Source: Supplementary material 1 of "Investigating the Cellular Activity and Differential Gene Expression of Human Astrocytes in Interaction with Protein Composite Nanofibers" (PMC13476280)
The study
The authors make electrospun nanofibers from polycaprolactone (PCL), alone or blended with soy protein isolate (SPI), collagen or both, grow human fetal astrocytes on them in culture, and examine viability, cell cycle, markers, migration and gene expression.

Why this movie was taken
It is one of four example recordings for the migration analysis, which compares fiber compositions and random with aligned fibers. This one is captioned random SPI/PCL fibers (one figure legend calls the matching panel aligned; the caption and main text say random). Cells were grown on the fibers for two days, then labelled with wheat germ agglutinin-Alexa Fluor 488, shown here in grey. The fibers are not labelled. Coloured dots and lines are tracks of individual cells added in ImageJ; not every cell is tracked. Single panel, widefield fluorescence at 37 °C with CO2, one image every 5 min for about 3 h (36 frames). No clock or scale bar is printed.

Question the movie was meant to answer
How do fetal astrocytes behave on randomly oriented SPI/PCL fibers over three hours: do they move, and if so, in what directions and how far?

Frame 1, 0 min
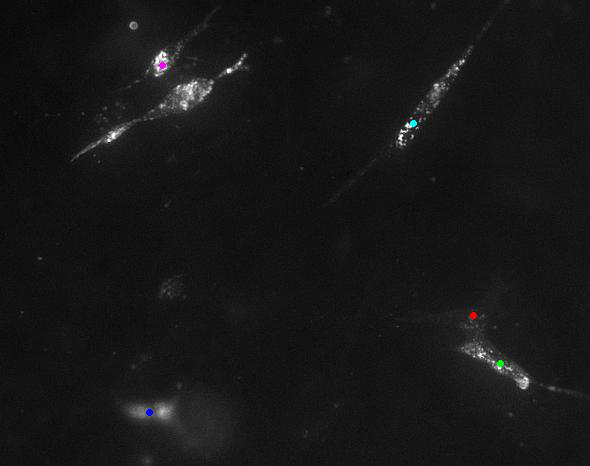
These human fetal astrocytes have attached to the SPI/PCL mat and are mostly stretched into narrow spindles, a shape that suits crawling along thin supports. In other migrating cells, actin pushes a leading process forward, integrin-based adhesions grip the substrate, and myosin contraction brings up the cell body and rear; fibers usually confine those adhesions to lines and so guide the process. The experiment asks whether a random mesh lets the cells move, and whether it gives them a shared direction.

Wheat germ agglutinin binds sialic acid and N-acetylglucosamine on surface glycoproteins. Here it marks the outlines faintly and bright grains strongly, so much of it has probably been endocytosed, with grains clustered in the cell bodies, probably around the nuclei.

Three cells are bipolar, with long thin processes at both ends, and lie along roughly the same axis. The bright cell of the neighbouring pair lies across that axis, touching or overlapping a much dimmer tracked cell. Unlabelled fibers probably set these axes, but the frame cannot show it. A blurred tracked cell probably sits at another depth in the mat. Elongation reveals each cell's axis, but not yet which end leads or whether it is moving.

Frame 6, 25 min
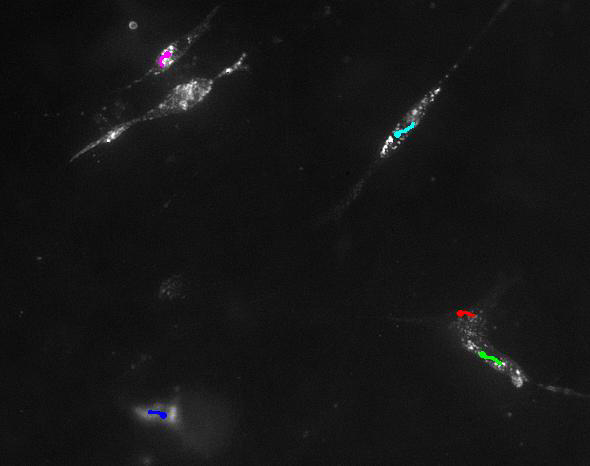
The astrocytes are crawling, each mainly along its own long axis, and not all in the same direction. The clearest mover is the long bipolar cell: its body advances steadily toward the thin process nearer the centre of the field, which marks that process as the leading one. The process persists and becomes broader and more diffuse ahead of the body, probably from new membrane spreading. The grain-filled rear advances further than the front, so the body shortens and leaves a thin, beaded tail that runs out of the field. This fits myosin-driven contraction pulling the rear in while tail adhesions hold, though neither is labelled.

The small tracked cell in the upper group edges the opposite way along a similar axis. The bright cell of the neighbouring pair shifts toward its dim partner, its tail still extended behind it, and the partner's tracked point also steps away from it as grains begin to enter the dim area. The blurred cell moves roughly opposite to that pair. The large untracked bipolar cell stays put, so stage drift cannot explain these movements. A shared axis evidently does not impose a shared direction.

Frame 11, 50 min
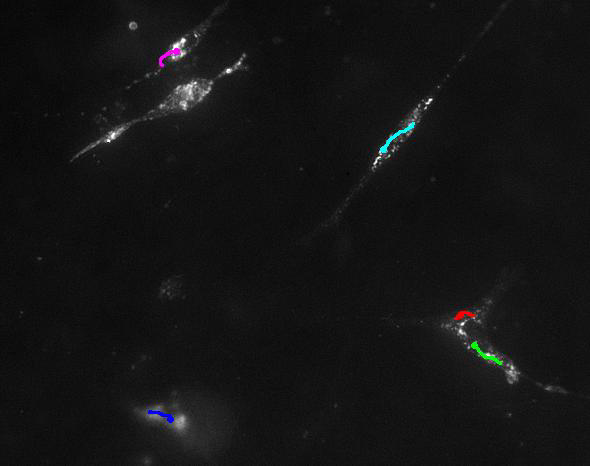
The astrocytes keep the directions they had earlier, so the bipolar cells are persistently polarized rather than jittering. In the clearest mover, the leading process reaches farther along nearly the same line, its faint broad region shifting outward while the stretch behind it narrows. The grain-filled body follows by roughly a sixth of its length, with front and rear now advancing about equally. Extension and rear contraction therefore look better balanced than before, while the long tail remains, probably still adhering beyond the field.

The small upper cell keeps going the opposite way, its process lengthening ahead and a beaded strand trailing behind. In the neighbouring pair, the bright cell's grains crowd into the Y-shaped junction, while its tail thins and partly retracts beyond a small swelling that has been there from the start. The dim partner barely moves. The Y's sharpening arms could belong to it or be branches of the bright cell; overlap hides which. The blurred cell creeps onward and begins to pivot, its front lobe swinging off the cell's original axis. The untracked bipolar cell still holds its place.

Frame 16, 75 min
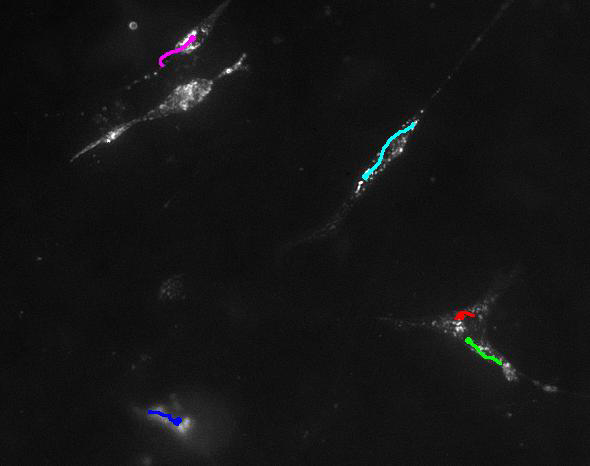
The clearest mover is now steering with its leading process. From about 55 min the distal part bends away from the body's line and lengthens along the new heading, while the body still follows the old axis and crawls faster than in the previous interval. The front probably met a differently oriented fiber, as a random mesh would offer, though spreading unguided by a fiber could also bend it. Body front and rear advance by roughly equal amounts, supporting balanced traction and contraction. The tail stays stretched behind as a thinner, beaded thread that still reaches the edge of the field, so its far end is probably still anchored.

The small upper cell keeps its heading as its grain-rich body moves into the process ahead, leaving beads along its former path, probably membrane remnants or retraction fibers.

The bright cell of the pair has slowed. Its tail swelling holds its place, but the rear of the body draws slightly inward and the thread beyond the swelling shortens, so that point is probably an adhesion under load. Grains fill the Y junction and its side arms grow clearer, consistent with competing fronts, although overlap still hides their owner. The dim partner barely moves. The blurred cell creeps on, sharpening as it nears focus; the untracked bipolar cell stays put.

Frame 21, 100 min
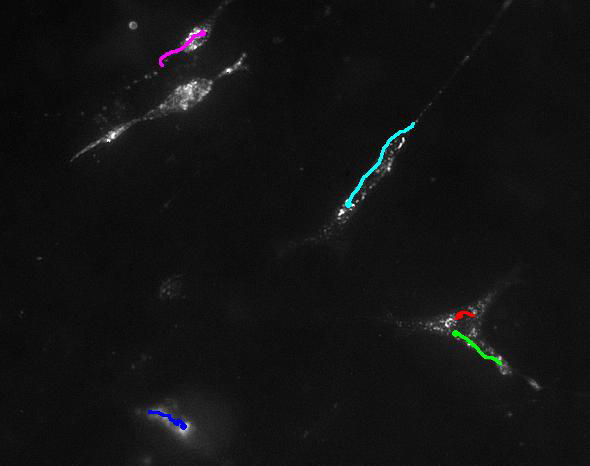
The fastest astrocyte is now bringing its body up behind a front that has nearly stalled. Its grain-filled body advances steadily along the old axis and closes on the bend. The tip beyond the bend gains little, so the leading process shortens as grains enter its base. From about 85 min faint material also spreads from the outer side of the bend toward a faint stationary spot that was there before the cell arrived, so a second protrusion may be competing with the bent one. Bright grains gather at the rear as it advances. A bead on the tail travels inward at the body's pace, so the nearer part of the thread is being drawn along, or is carrying material forward, rather than simply being left behind.

The bright cell of the pair has resumed moving toward the Y junction. Its tail swelling, nearly still for most of the interval, jumps inward in the last five minutes, which suggests a tail adhesion giving way under tension. Grains spread along one side arm, but ownership stays unclear and the dim partner holds position.

The small upper cell moves into its leading process and becomes more compact. The blurred cell creeps on; the untracked bipolar cell remains in place.

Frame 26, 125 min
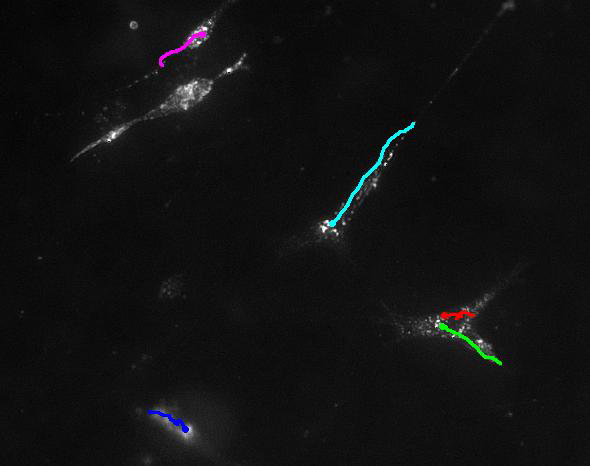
The bright cell of the pair has now freed its rear. Its tail swelling slides inward through the first part of the interval and merges with the back of the cell by about 115 min; the rear then keeps drawing toward the Y junction. This supports the earlier idea of a tail adhesion yielding under tension, probably from myosin contraction. The dim partner, almost still since about 25 min, shifts the same way, while the arm ahead of both broadens into a grainy fan. Either the bright cell is pulling or pushing its partner, or both tracks follow parts of one branched cell. The opposite arm stays extended, so polarity at the junction remains unresolved.

The fastest cell packs its grains into the bend, its front still split between the bent process and the flap, which has filled in beside it. A bright swelling now stands out on its distant tail, right where the tail meets the edge of the field. It brightens almost in place, so it marks either the anchored tail end or a thickening on a tail that continues out of view.

The tracked point of the small upper cell stops, though its rear still creeps forward, so its advance has slowed rather than ended. The blurred cell creeps slightly; the untracked one stays put.

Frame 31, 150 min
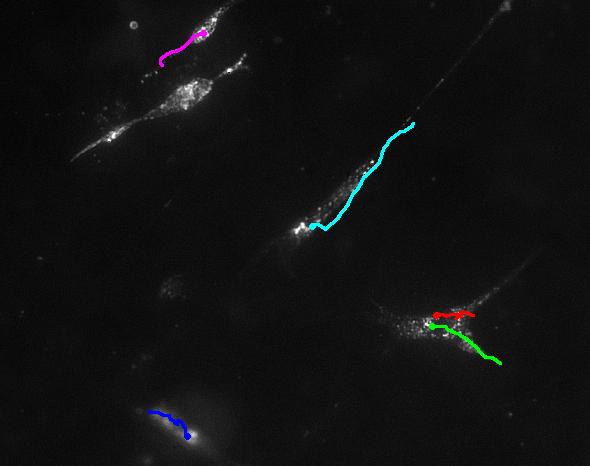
The fastest astrocyte has resolved its split front in favour of the bent process. The flap gives up its grains and withdraws between about 135 and 145 min, leaving only the faint spot that was there before the cell arrived, while the leading grains enter the bent process. As the flap lets go, the body swings sideways off its old path and straightens toward the new heading, fastest between 140 and 145 min and nearly complete by 150 min. At its quickest this matches the best steps of the earlier crawl, but its sideways direction and its timing suggest that the flap's adhesions had been holding the body in the bend, and that tension between front and tail then pulled the cell straight. The tail swelling stays in place and brightens, so that part of the tail probably still holds.

At the Y junction, the bright cell's rear draws in further and both tracks creep the same way. Grains leave the opposite arm, which thins and lengthens, so it is probably becoming a trailing tail as polarity settles toward the grainy fan. One cell or two remains unclear.

The small upper cell's rear hardly advances, though its trailing strand shortens and grains spread into the process ahead. The blurred cell creeps on; the untracked one stays put.

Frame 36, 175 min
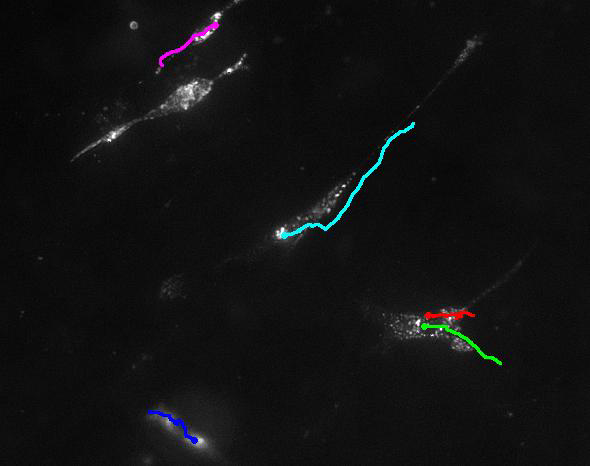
The fastest astrocyte is finally reclaiming its long tail. The tail swelling, which had held its place, starts sliding inward by about 160 min, moves fastest after 165 min at two to three times the body's pace, and draws out into a grainy wedge. Its adhesions now seem to yield to tension. Ahead, the faint leading process lengthens along the new heading and the body follows it.

At the Y junction, both tracks creep the same way behind the grainy fan. The opposite arm keeps nearly its full length but bows, and grains thin out at its base, which fits a trailing tail whose tip still holds. One cell or two remains unresolved. The small upper cell's tracked point steps forward but its rear barely shifts, so this is partly grains moving within it. The blurred cell creeps on.

Over three hours, these astrocytes moved in several directions and very unequally: the fastest ended about one and a half lengths of its grain-filled body from where it began, along a path of nearly two, while the untracked bipolar cell stayed put.

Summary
Human fetal astrocytes on this mat crawl as polarized, elongated cells. A leading process reaches out, the grain-filled body follows, and a long tail holds before being drawn in. Wheat germ agglutinin shows the membrane and probably endocytosed grains; in another cell line most surface label was internalised within an hour (PMC6389894). Actin, adhesions and fibers are unlabelled, so the traction and contraction behind these movements are inferred.

The fastest cell bent its leading process from about 55 min while its body kept to the old axis. The body reached the bend by about 125 min and a second flap formed there. The flap withdrew between 135 and 145 min as the body swung onto the new heading, and its tail swelling slid inward from about 160 min. The small upper cell moved the opposite way, slowing to a creep after 100 min. At the Y junction, the bright cell's tail pulled free between 95 and 115 min. One arm became a grainy fan while the opposite arm thinned and lengthened into a probable tail, and both tracks moved toward the fan. The blurred cell crept along and turned its axis by about 30 degrees. The large untracked bipolar cell stayed in place.

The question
The movie answers partly. All five tracked points move, though the two at the junction may follow one cell. Headings differ: the fastest and small upper cells move in nearly opposite directions on a similar axis, while the blurred cell and the bright junction cell move roughly oppositely on another. Movement is mostly persistent, with turns. The fastest cell's net displacement is about one and a half body lengths, along a path of nearly two, and two to four times that of the other tracks. Without a scale bar, microns cannot be given. The companion movies do not settle guidance by fibers: tracks share one axis in both collagen-containing examples, captioned random and aligned, but scatter in the example captioned aligned SPI/PCL. With fibers invisible and few cells here, the fiber arrangement cannot be read from the tracks.

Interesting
First, both clear tail releases are abrupt: a swelling that had held its place for about an hour moves two to three times faster than the body usually crawls. Stored tension may be yielding at adhesions. In other cells on deformable fiber matrices, adhesion failure at the rear releases stretched fibers and throws the cell forward (PMC6414652); here neither body makes a comparable leap. The sideways swing of the fastest cell is no quicker than its best crawling steps, but it coincides with the flap's withdrawal. The timing is clear; the mechanism is only moderately likely. Imaging paxillin and labelled fibers, with mild myosin inhibition or laser cutting of a tail, would test it.

Second, the Y junction settles from several arms toward one fan and one thin tail. Its total label stays roughly constant while nearly all of it passes from the bright body into the area that began dim. That would fit one branched cell filling its own faint front, as the fastest cell does, and I lean slightly that way. Two cells moving into overlap could look the same. Mosaic cytoplasmic labels with nuclear and N-cadherin markers would decide.

Third, the small upper cell trails a beaded strand along its path. These beads may be retraction fibers, perhaps with migrasomes, which this lectin labels in other cells (PMC6389894). My confidence is low, because the strand shortens from about 135 min and much of it may be retrieved tail. Tetraspanin-4 imaging and electron microscopy could distinguish these.

